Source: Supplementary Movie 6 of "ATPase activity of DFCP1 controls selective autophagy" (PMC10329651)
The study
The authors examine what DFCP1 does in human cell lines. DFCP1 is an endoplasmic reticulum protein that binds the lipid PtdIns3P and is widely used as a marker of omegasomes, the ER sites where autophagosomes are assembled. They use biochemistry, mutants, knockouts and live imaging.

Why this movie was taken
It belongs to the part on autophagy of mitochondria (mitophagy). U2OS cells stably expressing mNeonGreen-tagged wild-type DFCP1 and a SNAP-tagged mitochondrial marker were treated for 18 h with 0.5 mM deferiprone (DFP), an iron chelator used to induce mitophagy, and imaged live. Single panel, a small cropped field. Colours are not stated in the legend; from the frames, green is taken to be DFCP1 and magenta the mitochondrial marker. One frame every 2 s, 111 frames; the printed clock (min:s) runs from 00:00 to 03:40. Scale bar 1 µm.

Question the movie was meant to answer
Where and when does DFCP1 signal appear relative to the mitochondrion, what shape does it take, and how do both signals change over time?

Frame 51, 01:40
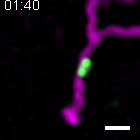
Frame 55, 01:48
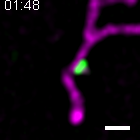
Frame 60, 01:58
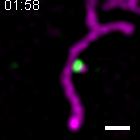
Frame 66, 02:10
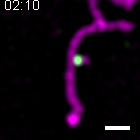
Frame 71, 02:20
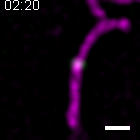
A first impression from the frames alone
Mitochondrial material emerges sideways through the DFCP1 structure while the parent tubule stays intact. Seen: from 01:40 the tubule bulges at the DFCP1 site. By 01:48 a nub lies beyond DFCP1, and by 02:30 a round body stands off the tubule with DFCP1 exactly at its neck, while the parent remains one line. The protruding body becomes larger and brighter (faint nub at 01:48, full round body at 02:30) while DFCP1 gets smaller. Inference: mitochondrial content may keep moving through a narrowing collar into a side bud. That is geometrically unlike ordinary fission across a tubule, where a terminal or internal segment is cut out. Alternative: the bud only becomes more visible as it lies flatter in focus.

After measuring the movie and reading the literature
Mitochondrial bud emerges sideways at shrinking DFCP1 patch
A small piece of mitochondrion sticks out sideways at a shrinking patch of the autophagy protein DFCP1 while the parent mitochondrion stays in one piece, which the authors themselves describe; the bud's apparent later enlargement comes mostly from a change of viewing angle.

When mitochondria are marked for autophagy after iron chelation, a piece has to be parted from the network. Here that piece comes out of the side of a tubule, with DFCP1 at its neck.

What could not be tested comes first. There is no z-stack, phagophore marker or perturbation in these files. The ring's lumen is hardly resolved in this movie: a dip between DFCP1 lobes appears in 1 of 33 frames, against 27 of 45 in Movie 5. Passage through DFCP1 is therefore inferred here.

The observation itself holds. Magenta alone shows a shoulder at about 01:40, a nub by 01:48 and a stalked knob by 02:10, with the parent unbroken. Green does not leak into magenta. Off-axis material rises from near background to about 9,600 units by 02:10 while the DFCP1 long axis halves, from about 0.8 to 0.4 µm.

The first reader missed a turn. The bud is on the right until 02:10 and on the left from 02:28-02:30. In between DFCP1 is out of focus and the bud overlies the tubule. Off-axis signal nearly doubles across this turn, but total mitochondrial signal at the site stays at 61-65k. It had risen from 52.7k to 63.6k before the turn. Control discs on the same tubule changed by about -11% and +8%, so general brightening is not the whole answer. Some 20% more material thus appeared at the site early, and little afterwards although DFCP1 kept shrinking. Entry into the focal plane could still account for the early part.

Movie 5 repeats the geometry, making 2 of 2 mitophagy movies, one event each: a ring on a tubule, then a lateral body that lengthens about threefold as DFCP1 collapses. There it lengthens even when DFCP1 is a dot, but tilt is not excluded. The two movies thus disagree on late intake.

The authors already report the event. The legend of this movie and of Supplementary Fig. S10a says part of the mitochondrion is threaded through the ring lumen, for more than ten events. The figure shows the bud, the neck and the released body. The text says fragments are channelled through the ring, and the Discussion suggests constriction pinches off cargo. The contrast with ordinary fission belongs to an existing debate, which reviews describe; two primary papers could not be opened.

Verdict: real, partly over-read, and in the source paper. What remains is a modest question about the order of cargo intake and ring closure.

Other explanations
(1) Reorientation: a bud of fixed size turns into view. For: side swap, focus loss, doubling without rise of the site total. Explains the late enlargement (about 0.8). As the whole growth about 0.17: the total rises 20% in frames 50-66 while DFCP1 is sharp, and control discs change by -11% and +8%; a body rising into focus locally could still do this. (2) Separate or pre-existing piece resting on the tubule: plain line and no extra signal before frame 50, bud then stays joined via DFCP1 in frames where it is resolved; about 0.05, not excluded without a z-stack. (3) Bleed-through: excluded. (4) Fission across the tubule: parent unbroken at frames 51-83 in the frames viewed; whether fission proteins release the bud is untested.

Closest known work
Nearest: PMC10329651 (source, opened): same event, threading, constriction, release. Left as new: only the time course of bud against DFCP1 and the side swap. PMC10761139 (same group, passages opened): phagophore extrudes at maximal omegasome size, then constriction; no bud measurement. PMC6739445 (Zachari 2019, passages opened): DFCP1 and LC3 engulf mitochondrial fragments after ivermectin; already fragmented mitochondria. PMC10656428 (review, passages opened): mitophagosome formation reported independent of fission; piecemeal mitophagy seemingly DRP1-independent; possible ESCRT pinching. PMC7093328 (review, passages opened): same debate. PMC11893173 (passages opened): DFP piecemeal mitophagy via SNX10 vesicles, no omegasome neck in passages read. Yamashita 2016 (PMC5147001) and Abudu 2021 (PMC8160579) could not be opened.

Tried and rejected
Tubule baseline subtraction by line density x length swung by >10k between frames; replaced by fixed-disc totals. Bud segmentation fails at 67-74 and 103-106, when the bud overlies the tubule; not used as bud size. Movie 5 frames 65, 75 and 77 merge with a neighbour; discarded. Ring-lumen test: 1 of 33 frames here, 27 of 45 in Movie 5.

